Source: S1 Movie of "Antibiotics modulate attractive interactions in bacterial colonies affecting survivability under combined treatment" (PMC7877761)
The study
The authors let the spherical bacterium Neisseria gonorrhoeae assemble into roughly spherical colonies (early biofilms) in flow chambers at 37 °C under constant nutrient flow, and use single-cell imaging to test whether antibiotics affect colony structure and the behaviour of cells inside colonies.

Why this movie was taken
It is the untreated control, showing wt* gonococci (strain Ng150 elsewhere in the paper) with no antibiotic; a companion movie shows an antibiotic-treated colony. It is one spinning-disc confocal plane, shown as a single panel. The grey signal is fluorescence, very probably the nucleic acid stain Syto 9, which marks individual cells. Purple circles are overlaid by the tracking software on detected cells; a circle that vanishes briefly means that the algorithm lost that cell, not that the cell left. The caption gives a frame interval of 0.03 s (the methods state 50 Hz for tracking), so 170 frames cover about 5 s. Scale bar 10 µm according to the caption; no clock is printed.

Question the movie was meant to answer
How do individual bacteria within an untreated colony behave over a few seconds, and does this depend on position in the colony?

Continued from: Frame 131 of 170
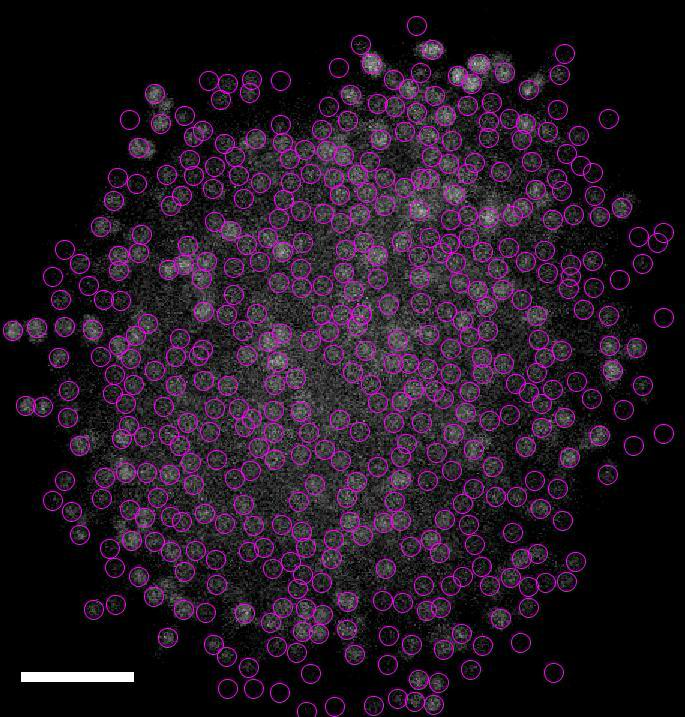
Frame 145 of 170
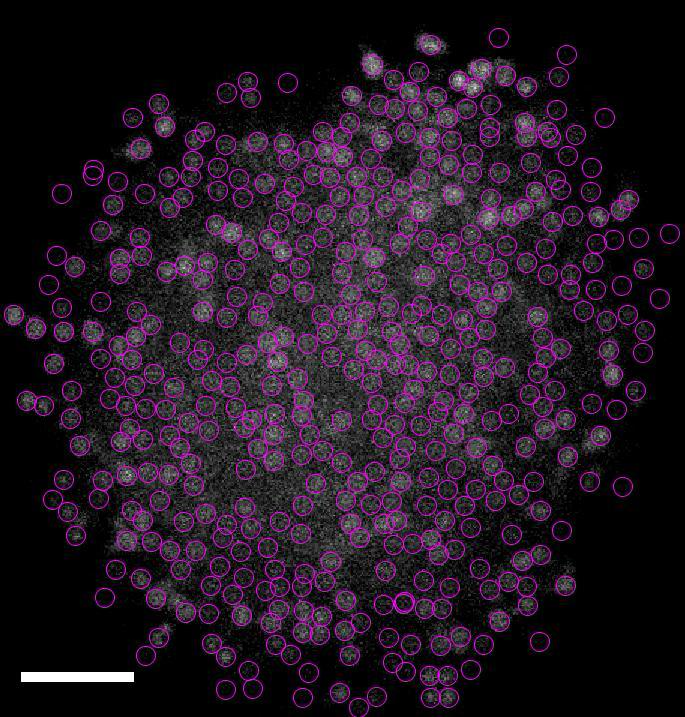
The string at the left edge stops lengthening over this interval, and its end cell now swings instead of moving further out. That cell sweeps about 2 µm sideways over roughly 0.36 s, with a pause midway, then falls back by about 0.7 µm. It keeps about 2-2.4 µm from the next cell throughout, while the three inner cells finish within about 0.6 µm of their starts. A pilus bundle with a flexible attachment would allow such pivoting with little stretching. The reversal argues against steady flow alone; thermal motion, fluctuating flow or other pili could swing it.

The bottom-edge group of four drifts gradually about 1.1 µm along the rim and slightly inward, arrangement largely kept, further evidence that its internal bonds persist. On the right flank, a bright cell opens into two about 1.2 µm apart, probably a diplococcus turning through depth. On the upper-left flank, one cell shifts about 1 µm inward and fades while its bright neighbour stays, so detachment remains unproven. Bright interior cells hold within about 0.2 µm, still caged.

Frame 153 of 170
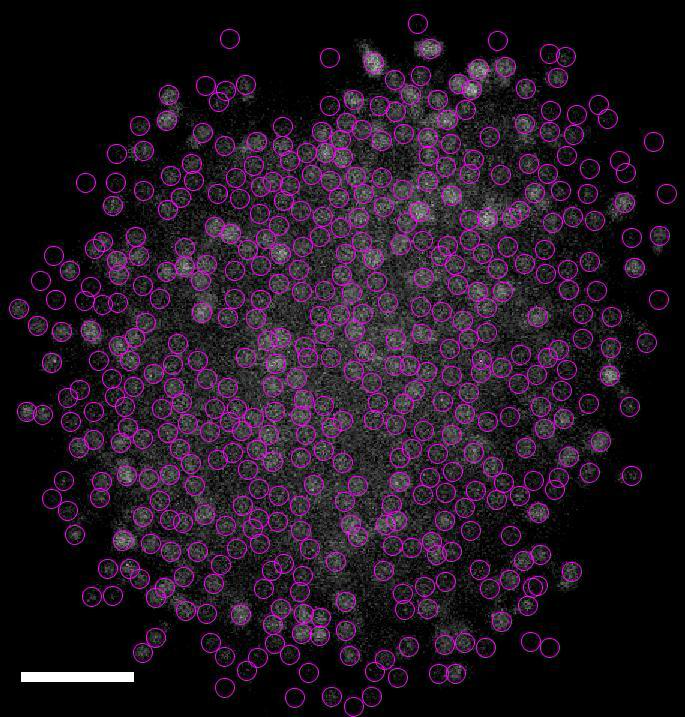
Rim cells keep tilting through the focal plane on individual moorings over this 0.24 s. On the lower-right edge, a single bright cell stays put while a second appears about 1.4 µm outward along the rim within the first 0.1 s; by the end the brightness has begun to pass to the newcomer. That fits a bonded partner rolling into view better than a cell sliding along the edge. The left-edge string's end cell moves another 0.7 µm, yet stays about 2.2 µm from the next cell, which supports a flexible pilus link. Both outer string cells dim by about a third, so that part of the string is probably tipping in depth. Below it, a close pair travels about 0.6-1 µm along the edge with its spacing nearly kept, dimming and recovering on the way, as a bonded pair wobbling in depth should.

The bottom-edge group of four no longer shows as a unit: its inner two cells appear to shift about 0.8 µm together, while the outer two fade. The outer pair has probably rolled out of plane, as this group seemed to do before, but separation or detachment cannot be excluded. On the upper-left flank, one cell fades while an outer neighbour brightens beside a persistently bright cell.

Bright interior cells stay within about 0.3 µm, still caged.

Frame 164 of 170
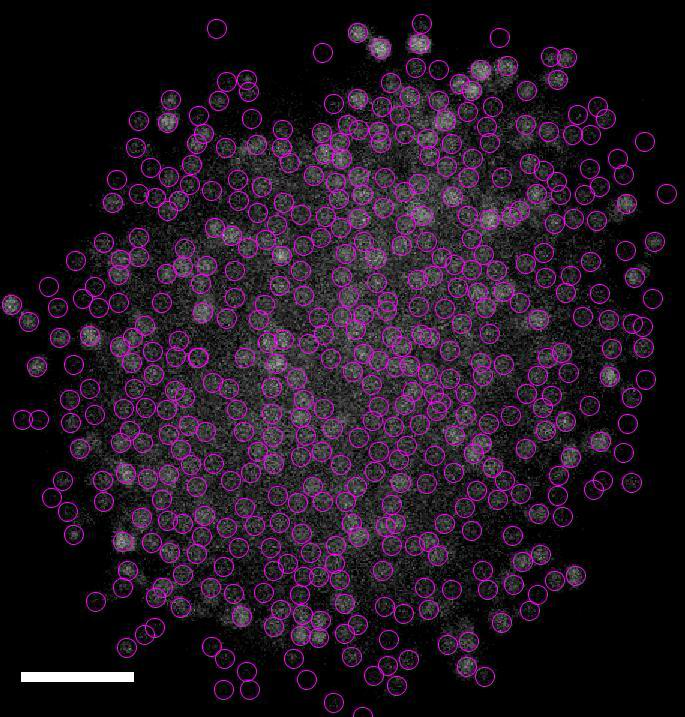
The left-edge string rolls out of the focal plane and returns changed. Its outer two cells fade over the first 0.1 s and are nearly invisible for about another 0.1 s, then brighten again further out, with the end cell overshooting before it eases back. Their mutual gap is still about 2.4 µm, but the gap to the third cell has grown from 2.2 to about 3 µm, while that third cell moves only about 0.7 µm. Some of the change may come from a tilted link swinging flat, but a real lengthening is likely too. Pili probably bridge it: from other work they average about 1 µm, but some exceed 10 µm (PMC4565587). Bonds may have slipped or broken while remaining ones checked the pair, although the crossing itself was out of view.

Just below, the close pair at the same edge fades to background within about 0.15 s and does not return in this interval, so here tilting and detachment are both open. Between them a cell jumps outward by about 1 µm, mostly in the last 0.06 s, so these changes are staggered. At the top edge, a bright cell moves about 1.6 µm outward as a faint partner brightens beside it, probably rolling into the plane on loose tethers.

Some bright right-flank rim cells barely move, and bright interior cells stay within about 0.3 µm, still caged.

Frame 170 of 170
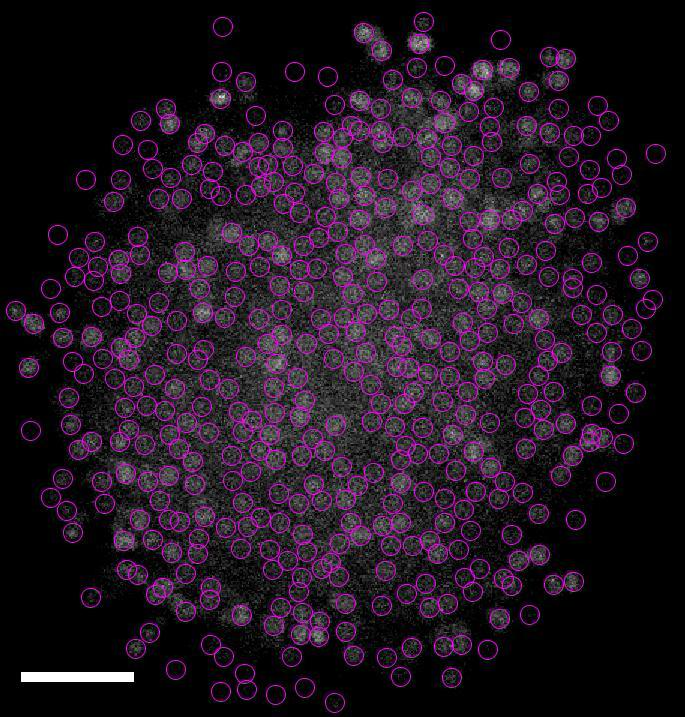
The colony ends the record as it began: a caged interior inside a rim of individually tethered cells. In this last 0.18 s, the left-edge string's outer two cells ease inward by about 0.5-0.7 µm, and their gap to the third cell narrows from about 3.1 to 2.8 µm, so pili probably still bridge it. A cell just below shifts about 0.7 µm outward instead, which uniform flow cannot explain; elastic tethers, pilus pulling and thermal motion remain possible.

On the upper-left flank, a faint rim cell brightens almost in place, probably rolling into the focal plane. On the lower-right flank, a bright cell appears to open into two about 1.1 µm apart, probably a diplococcus turning. At the lower edge, a bright cell dims and may have slid about 1.6 µm; detachment cannot be excluded.

Bright interior cells stay within about 0.2 µm. Over these 5 s, mobility depended on position, but also on local bonds, since many rim cells held still.

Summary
Gonococci in a colony are held together, from other work, by type IV pili that bind, retract and release, giving a cohesive but fluid-like aggregate. Over about 5 s (3.4 s if acquired at 50 Hz), this untreated colony stayed intact. Interior cells that could be followed throughout finished a median of about 0.2 µm from where they started (nearly all within 0.5 µm), consistent with caging by crowding and bonds.

Rim cells instead slid, swung and apparently rolled through the focal plane from the first 0.3 s onward. Their motion was patchy: in each interval roughly a third to a half or more of the bright rim cells moved less than 0.3 µm beside others moving 1-2 µm, with little consistent inward or outward bias. A pair held, then jumped outward near 1.5 s; several cells moved inward near 1.8 s from different sides. A bottom-edge cluster gathered into a block of four by 3.0 s, shifted, and repeatedly faded and reappeared. A left-edge string straightened outward near 3.9 s, pivoted by 4.3 s, then dimmed out of plane and returned near 4.8 s with a wider gap, while a pair beside it faded and did not return. Tether release, elastic recoil, retraction, thermal motion and local flow probably all contribute. Pili were not visible.

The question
The movie answers this largely. Position clearly matters in this colony. Over 0.3 s, cells within about 1 µm of the edge spread by 0.70 µm (root mean square), those 1-2 µm in by 0.45 µm, those 2-3 µm in by 0.36 µm, and everything deeper by about 0.30 µm with no further trend. The deep value is barely above the 0.25 µm frame-to-frame position error, so those cells hardly move. The mobile layer is therefore only two or three cells thick. A motility gradient of this kind, with a length of about 1 µm, also appears in pilus-based simulations that reproduce gonococcal experiments (PMC8132470).

Frames 51, 61, 101-114 and 131-164 show the rim motion best. Position is not the whole story, since immobile rim cells in frames 33, 44 and 153 point to local attachment. Fast cells are lost more easily, so rim motion is if anything underestimated, and one plane misses vertical motion. The mechanism is inferred, and one control colony cannot by itself show an antibiotic effect.

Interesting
1. Rim cells can give way abruptly. The pair in frame 51 moved 1.4-1.8 µm in about 0.12 s, faster than known steady pilus retraction and about three times what free diffusion would typically give, which suggests stored tension released when bonds break. Most other rim moves, about 1 µm in 0.3 s, are within reach of thermal motion on slack tethers. I am moderately sure of the jump, less of the cause. Compare *pilT* mutants and stopped flow, using faster volumetric imaging.

2. A string of cells extended and stretched with gaps of about 2-3 µm (frames 131-170), too wide for touching cells. Pilus bundles could act as long, flexible moorings, perhaps an early step in dispersal. I am fairly confident of the gaps, but linkage is inferred, and the outer cells left the plane just before the last gap widened. Label pili fluorescently and follow such strings for minutes under different flow rates.

3. Small rim groups move as units, for example the sliding pair in frames 101-107 and the bottom-edge four (frames 97-148), suggesting stronger bonds within groups than to the colony, perhaps among recent siblings. Confidence is moderate, because the four faded more than once and cannot be proven to be the same cells each time. Test with three-dimensional correlated-motion analysis and lineage tracking.

